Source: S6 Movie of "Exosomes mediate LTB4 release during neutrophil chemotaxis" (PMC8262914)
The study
The authors use human blood neutrophils and the neutrophil-like cell line PLB-985 to study how LTB4, a lipid attractant, is released by cells, and test whether exosomes (small vesicles purified from the medium of stimulated cells) act on neutrophils.

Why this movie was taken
It tests the role of the LTB4 receptor. Primary human neutrophils were treated with DMSO (vehicle) or the LTB4 receptor-1 antagonist LY223982 (10 µM, 30 min) and placed in an EZ-Taxiscan microfluidic chemotaxis chamber. Transmitted-light greyscale images, no fluorescent marker. Four panels: left, DMSO; right, LY223982; top row, LTB4 (100 nM); bottom row, exosomes (50 µg/ml) from PLB-985 cells expressing mCherry-tagged 5-lipoxygenase. In each panel the cell label is at the top edge and the attractant label at the bottom edge. One image every 15 s for 60 min (240 frames). No clock or scale bar is visible.

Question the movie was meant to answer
How do neutrophils behave when exposed to LTB4 or exosomes, and does blocking the LTB4 receptor make any difference?

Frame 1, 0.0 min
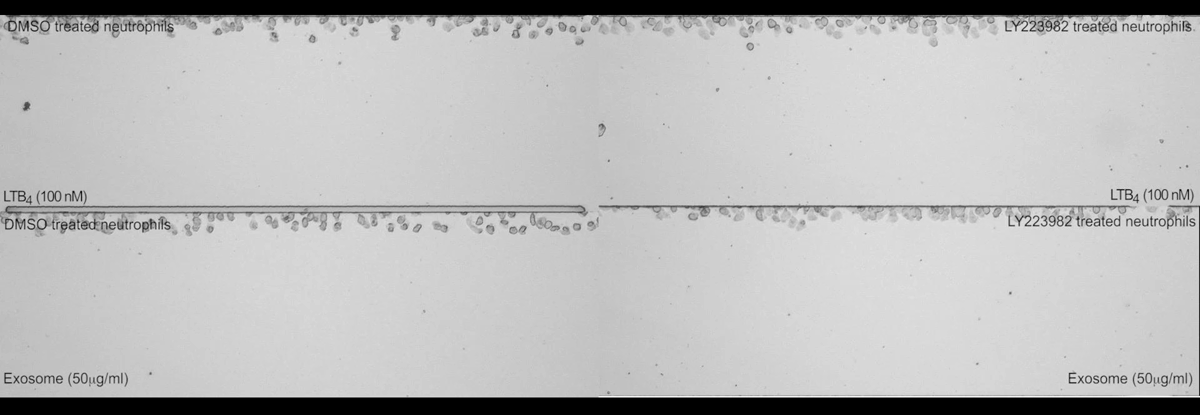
Human neutrophils sit at the start of a narrow channel, with an attractant source at the far side, so diffusion should set up a gradient across it. From other work, LTB4 binds BLT1, a Gi-coupled receptor. Signalling is stronger on the side facing the source, and there Gβγ, PI3K and Rac drive actin into a leading edge while myosin II contracts the rear. Stimulated neutrophils also make LTB4 through 5-lipoxygenase and release it, which recruits neighbours.

LY223982 blocks BLT1, so the LTB4 panels test whether the block works. The exosome panels ask whether vesicles from 5-lipoxygenase-expressing cells attract neutrophils, and whether they need the same receptor. If exosomes deliver LTB4, the antagonist should blunt the response; if they act through other ligands, it should not.

For now all four populations are at the starting line. Cells crowd along the loading edge and the channel beyond is essentially empty, so directed migration has barely begun. In the close-up, most DMSO cells facing exosomes are compact and round to oval, without an obvious long front-to-rear axis. A few lie slightly ahead of the edge, which could reflect loading or early movement; one frame cannot separate these. Starting numbers look broadly similar, although the rows are uneven.

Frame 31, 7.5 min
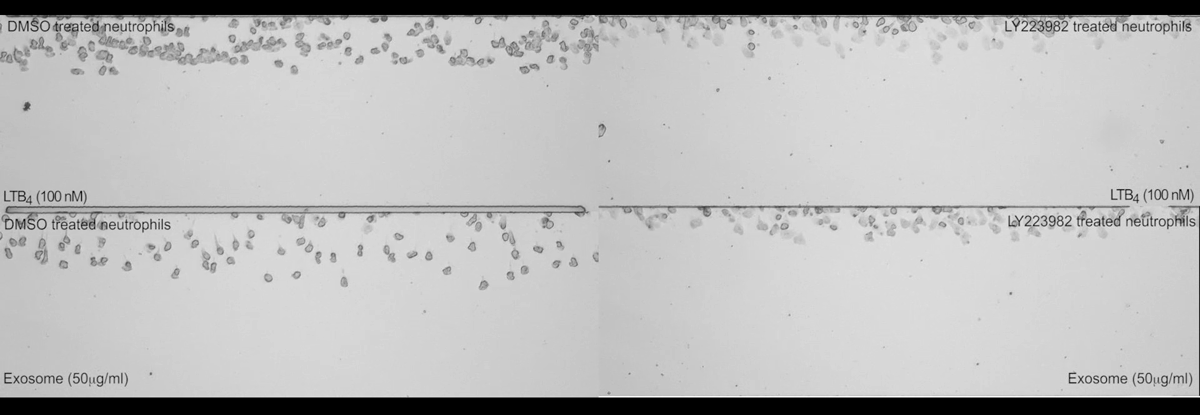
The DMSO-treated neutrophils are migrating toward both attractants, so exosomes are acting as a chemoattractant source within minutes. Both populations move steadily away from the loading edge. Facing LTB4, they advance as a crowded band while many more cells enter behind it, so the number visible in the channel roughly doubles; facing exosomes, they are fewer and more dispersed, and the leaders have gone a little further, about a third of the channel. The first exosome-facing cells are already ahead by 1.3 min. By 6–7.5 min several trail thin tails back toward the start while their bodies point at the source. This is front–rear polarity, probably Rac-driven actin at the front and a myosin II-contracted rear still adhering.

LY223982-treated cells barely leave the edge in either gradient, and their number in the channel hardly grows. Many look pale and probably flattened, as some already did at the start, so they may be spread rather than moving. The LTB4 arrest suggests BLT1 is blocked. The matching exosome arrest suggests that their attraction needs BLT1, consistent with LTB4 on or released from vesicles. A general motility defect remains possible without an unrelated attractant control.

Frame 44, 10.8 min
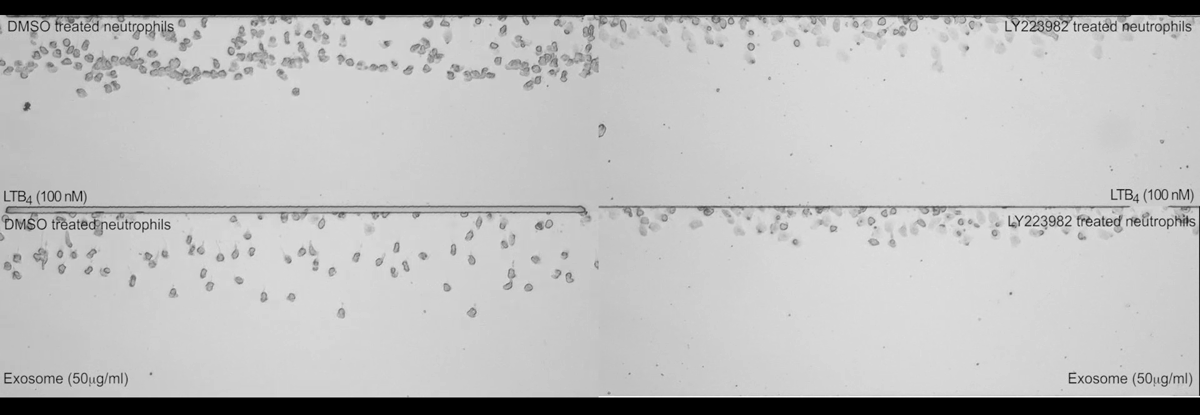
Most DMSO-treated neutrophils keep up directed migration, so their polarity is persistent rather than a brief response to stimulation. The exosome leaders have passed mid-channel and gained more ground than the LTB4 leaders, perhaps because the gradients differ or because less crowding slows them less. Many still trail thin tails behind rounded bodies and migrate well apart, so close contact is not needed for guidance; soluble relay between them remains possible.

Facing LTB4, many cells touch side by side and advance as a compact row, with only a few ahead. Crowding or secreted LTB4 could keep them together. Alternatively, they may steepen the gradient locally by taking up and breaking down LTB4, as neutrophils are known to do, but the movie cannot separate these.

LY223982-treated cells remain near the edge in both gradients and only seep slowly outward. In a companion movie of the study, neutrophils facing plain buffer seep outward about as fast, so this is probably background crawling without attraction. That makes a drug-induced loss of motility less likely but does not exclude it.

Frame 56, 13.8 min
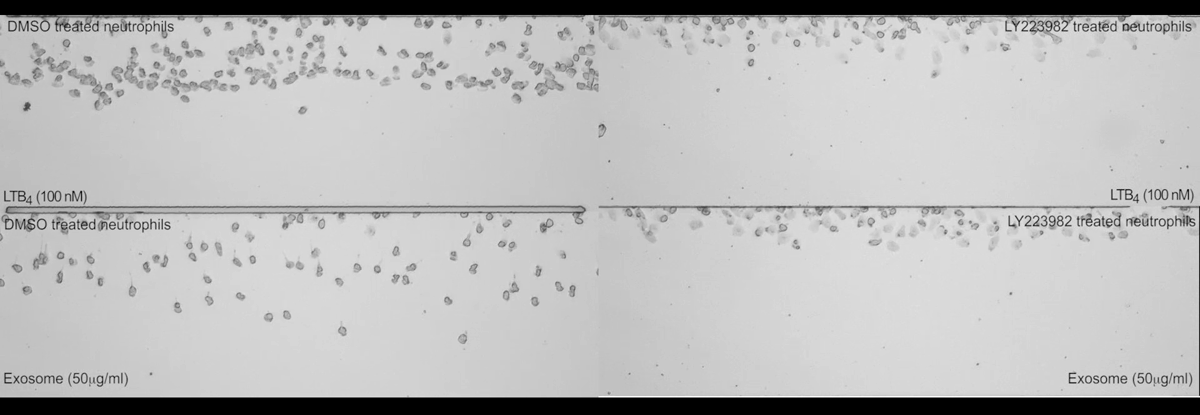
The DMSO-treated neutrophils keep chemotaxing, but no longer all at the same pace. Facing exosomes, the leaders and the cells just behind them gain roughly another tenth of the channel, while many trailing cells barely advance, and one lengthens and slips back slightly. Thin tails on some of the slow cells suggest that poor rear release holds them back; weaker signal far from the source or receptor desensitization could also contribute.

Facing LTB4, the band creeps forward more slowly than the exosome leaders, though its single forerunner nearly matches them. A small group ahead of the row draws together as its foremost cell drifts sideways into its neighbours. Secreted LTB4 could cause this attraction, but chance contact or adhesion would look the same.

LY223982-treated cells still stay near the edge in both gradients, so BLT1 remains the simplest shared requirement.

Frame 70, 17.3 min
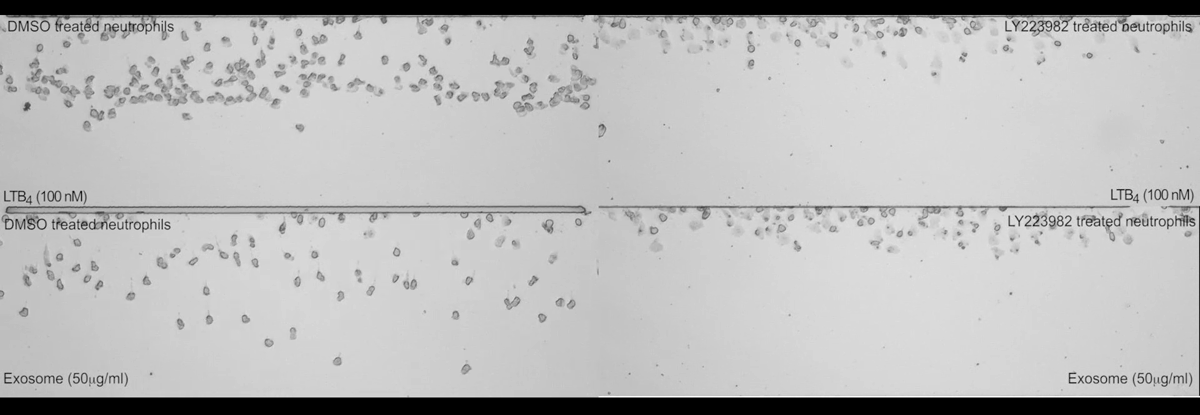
The DMSO-treated neutrophils keep reading the gradient, and the exosome-facing leaders sustain their pace as they near the source. The two foremost gain about another sixth of the channel and are now roughly four-fifths of the way across, so they have not stalled from receptor desensitization. The next cells also advance, more slowly, while many farther back gain little. Some still drag thin tails, so slow rear release remains plausible.

Facing LTB4, the crowded row creeps forward, and the few cells ahead of it move somewhat faster. The small group that had drawn together now loosens: its foremost cell pulls clear toward the source and the others space out behind it. Their contact was therefore brief, which argues against firm adhesion; it leaves chance contact or a short-lived local signal.

Most LY223982-treated cells show only small shifts near the edge in both gradients. One exception facing exosomes, a pale, spread cell, moves out ahead of its neighbours, so crawling is not abolished in every treated cell. For the rest, a mere delay becomes less likely, but BLT1 dependence and impaired motility cannot yet be separated.

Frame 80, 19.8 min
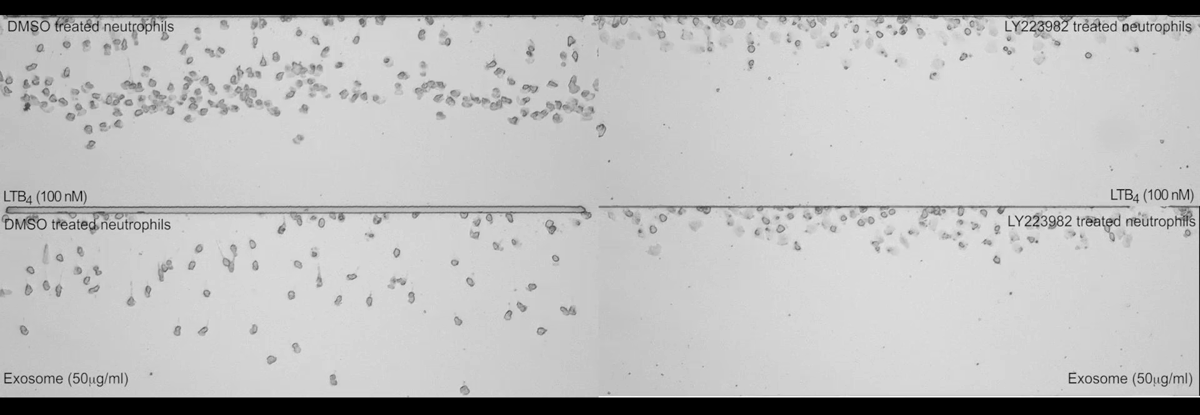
The DMSO-treated neutrophils can follow the exosome gradient across the whole channel. The foremost cell holds its pace and now reaches the attractant side, with the next close behind, so neither receptor saturation nor desensitization has halted them even where exosome signal should be strongest. Many trailing cells gain little. Some keep thin tails, and one remains pale and stretched without advancing, consistent with poor rear release.

Facing LTB4, the foremost cell of the loosened group passes the former forerunner and travels about twice as far as the row behind it, while its neighbours follow, spaced apart. Cells with open space ahead are thus often faster, perhaps through less crowding or a stronger signal. Position is not everything, though: one flattened cell ahead of the row stalls until the row catches up, probably reflecting differences in adhesion or polarity. The row itself is becoming less even, which argues against firm cell–cell adhesion.

LY223982-treated cells make no clear net advance in either gradient.

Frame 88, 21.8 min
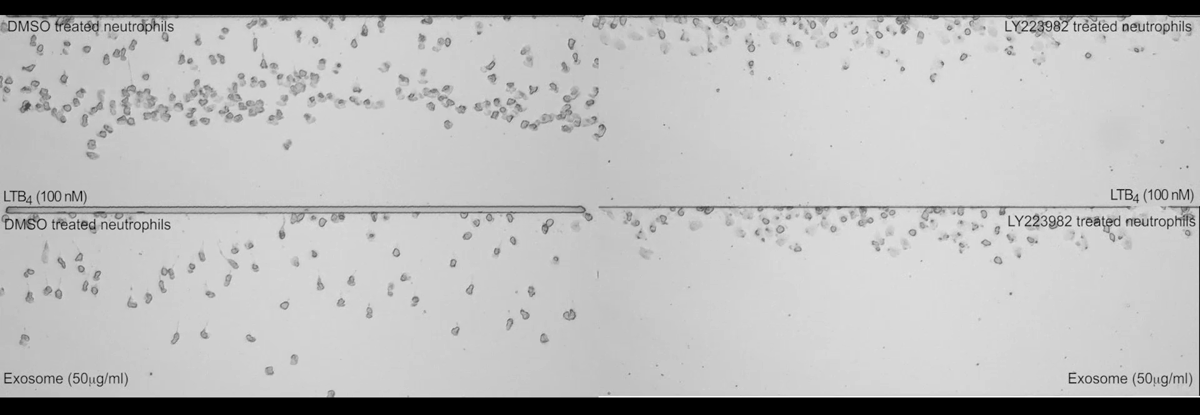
The DMSO-treated neutrophils stay responsive as the exosome leader crosses out of the channel and the second cell reaches the attractant side. Several cells behind them keep advancing at a similar or slightly slower pace, so arrival is spreading beyond one unusually fast cell.

Facing LTB4, the row keeps close to its slow pace, about 3–4% of the channel in these two minutes, even as its cells gather into tighter clumps with gaps between them. Clumping therefore does not stop the advance. Just ahead of it, cells angle sideways and close up behind their leader in a short file. Secreted LTB4 could draw them there, but a shared path or contact guidance would look similar. The lone forerunner widens and drifts sideways before turning back toward the source, probably by shifting its actin-driven front. One cell in the row keeps a long tail anchored behind it, so incomplete rear release is not peculiar to exosomes.

LY223982-treated cells show no clear net advance in either gradient.

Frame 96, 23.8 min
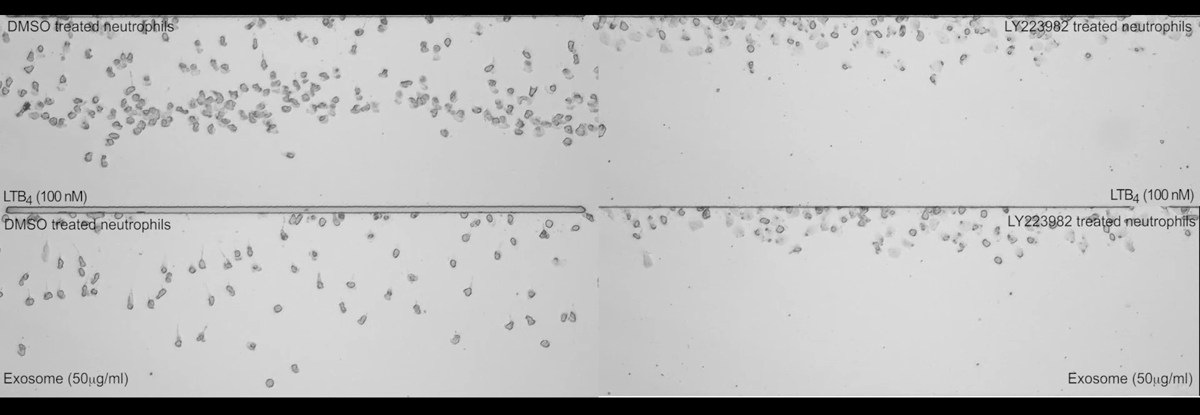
The neutrophils facing LTB4 break up most of the clumps they had just formed, so this contact lasts only a minute or two. Several tight rosettes in the DMSO row open into separate cells while the row creeps forward. That weakens firm adhesion or strong, sustained local attraction. Brief LTB4 relay or crowding followed by reorientation would fit better, but neither is directly visible. The short file ahead also opens, its two front cells ending nearly side by side. The lone forerunner gains more ground than the row, narrowing and then broadening crosswise, probably as its actin-driven front shifts. A row cell with a long anchored tail hardly advances, which fits slow rear release.

Facing exosomes, the second leader has now left the channel and the next two near the source. Several cells behind them advance too, some trailing tails, so the vesicles still guide cells after the fastest have gone.

Most LY223982-treated cells still make no clear net advance. The pale, spread cell ahead of the others facing exosomes crawls a little farther, so at least one treated cell can move while flattened.

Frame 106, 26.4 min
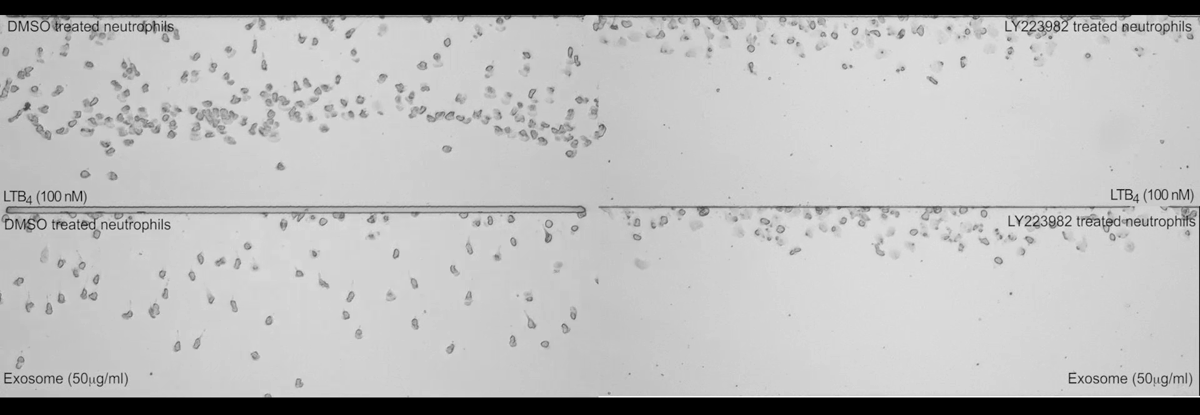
The neutrophils facing LTB4 gather again, so clumping recurs rather than being a single episode. In the DMSO row, cells converge from about 24.4 min into a central mass so tight by 25.6 min that their outlines blur, and a smaller rosette closes beside it. By 26.4 min the central mass is loosening. Repeated gathering and release could come from pulses of secreted LTB4, as in neutrophil swarming, but a crowded row that jams and reorients would look similar. The row as a whole keeps its usual slow pace, gaining about 4–5% of the channel, so gathering does not hold it back. Several cells along its front spread broad, pale margins toward the source, probably actin-rich lamellae, so they still sense direction while in contact. The forerunner and the pair ahead of the row keep moving with open space before them.

Facing exosomes, the next two leaders reach the attractant side and one leaves the channel. Followers advance unevenly, some still tailed.

LY223982-treated cells still make no clear net advance in either gradient.

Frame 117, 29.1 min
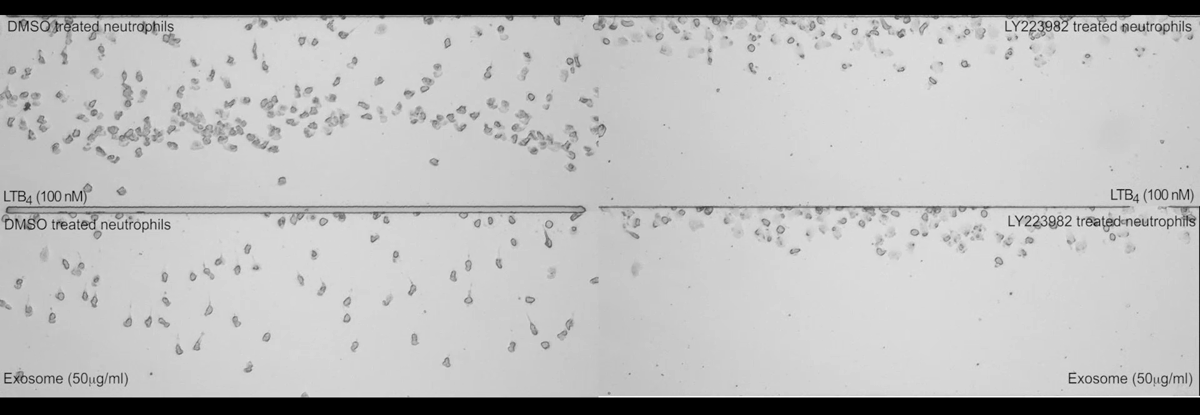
The neutrophils facing LTB4 now have their first cells close to the source, showing that this gradient too can guide them nearly the whole way. The DMSO pair ahead of the row gains ground steadily and lies just short of the attractant edge, and the forerunner keeps advancing despite a small sideways swing. In the row, the central mass loosens by about 27.4 min but stays crowded and draws together again. The smaller rosette beside it tightens, then from 28.6 min opens into a short file along the front. Such local, out-of-step rearrangement argues against one pulse coordinating the row; local LTB4 relay or cells jamming and reorienting both remain possible.

Facing exosomes, another leader exits and the next few approach the source. Several tailed followers barely move, and one advances while its body narrows, probably pulling against a rear that releases slowly.

LY223982-treated cells show no clear net advance in either gradient, so dependence on BLT1 still holds, with general motility untested.

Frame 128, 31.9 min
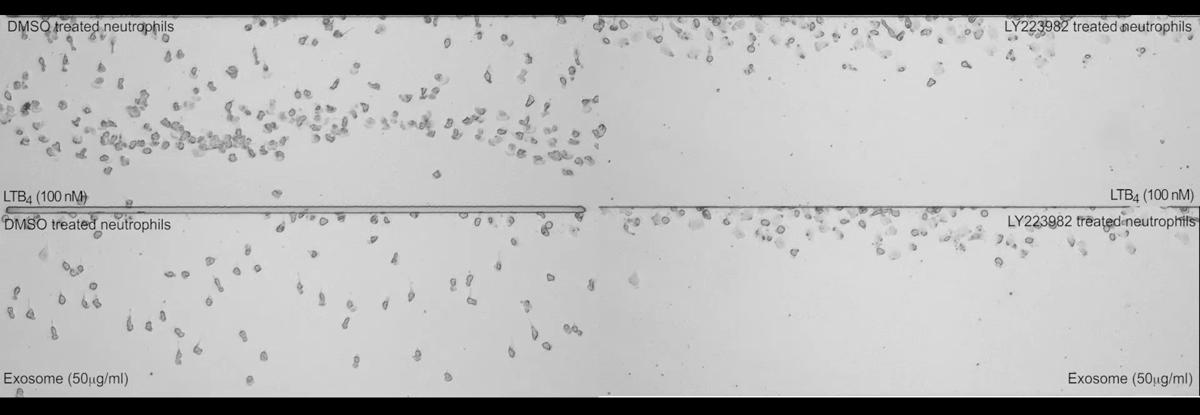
The neutrophils facing LTB4 now complete the crossing for the first time: the lead cell of the DMSO pair reaches the attractant edge by 31.9 min, its partner and the forerunner close behind. LTB4 therefore guides cells the whole way, as exosomes do, though the first arrival comes about 12 minutes later. In a companion movie the same LTB4 dose brings its leaders across sooner than exosomes do, so the delay probably reflects this chamber's gradient or crowding rather than a weaker attractant. The row gains about two-thirds as much ground as the forerunner. Its central mass stretches into a crowded strand around 30.1–30.6 min, then shifts as a loose clump while still creeping forward, so contact does not stop directed migration. Behind it, a small group loosens and then tightens again by 31.9 min; local LTB4 release could draw these cells together, but chance crowding is equally possible.

Facing exosomes, one more cell exits early and several followers advance, while some tailed cells barely move, again consistent with slow rear release.

Most LY223982-treated cells show no clear net advance. The pale, spread cell facing exosomes gains about another twentieth of the channel, crawling as fast as many DMSO cells.

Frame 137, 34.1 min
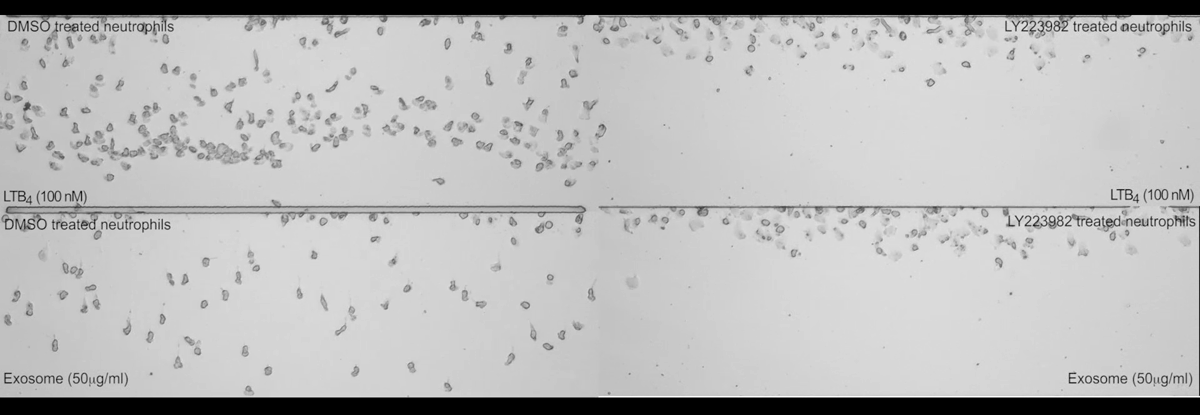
The neutrophils facing LTB4 now begin to leave the channel: the DMSO lead cell crosses the attractant edge soon after 32.4 min, and its partner is crossing by about 34 min. The forerunner, the third to arrive, narrows from a broad body into a slim one as it reaches the edge, probably reorganising its actin-driven front to pass it.

Behind them, contacts keep forming and dissolving locally. The small group that had tightened by 31.9 min opens into separate cells, and a rosette farther back resolves into two cells that both move toward the source. Meanwhile cells within the row bunch tightly around 33.4–33.6 min, then begin to loosen, and the central mass stays packed while creeping forward. These clusters do not hold their members, so crowding or brief LTB4 relay still fits better than firm aggregation.

Facing exosomes, one cell exits and several followers close on the source, so guidance persists. LY223982-treated cells show no clear net advance in either gradient.

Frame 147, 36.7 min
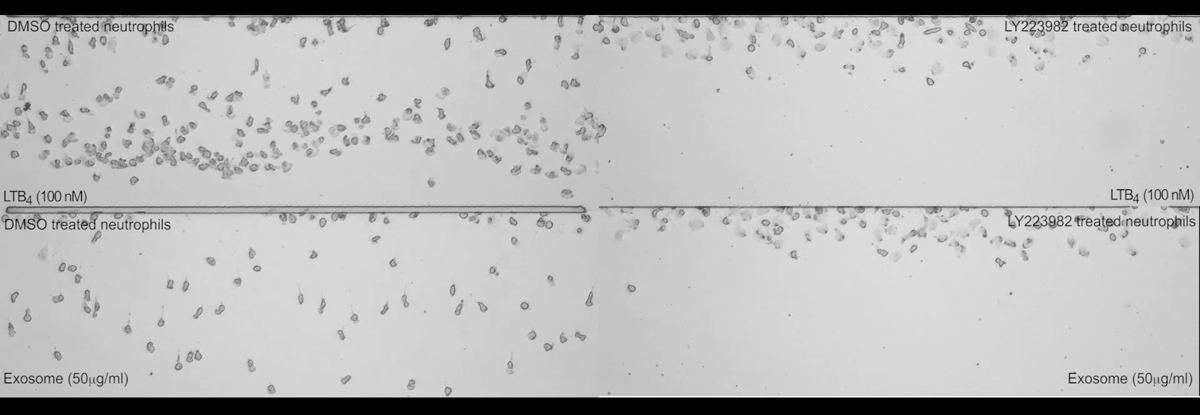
The neutrophils facing LTB4 loosen their longest-lived cluster without losing their heading, which again favours crowding or a short-lived local signal over firm adhesion. The packed central mass in the DMSO row opens gradually from about 35.4 min, and by 36.7 min most of its cells can be told apart, leaving one small tight knot at its front. A neighbouring group stays crowded, so release is local. Of two cells just ahead of the row, one advances past the other, which drifts sideways with almost no net gain; they probably differ in steering or adhesion. The former forerunner lingers at the attractant edge, then crosses out of view by 36.7 min.

Facing exosomes, another cell exits and a few followers approach the source, while several tailed cells barely advance.

Most LY223982-treated cells still make no clear net advance. The pale, spread cell facing exosomes creeps farther, to about two-fifths of the channel, and then becomes compact. It has crawled about a quarter of the channel in some 20 minutes, so treated cells can move; whether it follows the gradient or wanders cannot be told from one cell.

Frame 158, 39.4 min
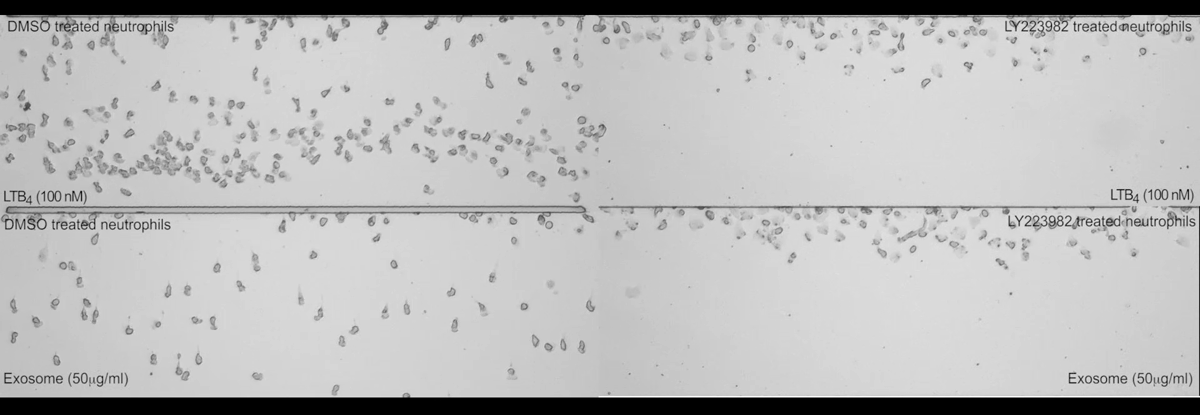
The neutrophils facing LTB4 repeat their gather-and-release behaviour while keeping their heading. In the DMSO row, the group that stayed crowded beside the loosened mass packs together until its outlines merge around 38.2–38.4 min, then opens by 39.4 min into a crowded wedge reaching back from the front. The small front knot loosens over the same interval while moving forward. Neighbouring clusters thus differ in timing, as before, so local LTB4 relay and jamming both remain possible. The two cells ahead gain about as much ground as the row, one drifting sideways, so open space gives no clear speed advantage here.

Facing exosomes, two more cells leave the channel and others creep closer to the source, some still tailed.

LY223982-treated cells show no clear net advance. The isolated cell facing exosomes, compact at the last look, becomes pale again and gains little more ground. It has probably respread and lost its dominant front, which shows that it is still attached and can remodel its cytoskeleton.

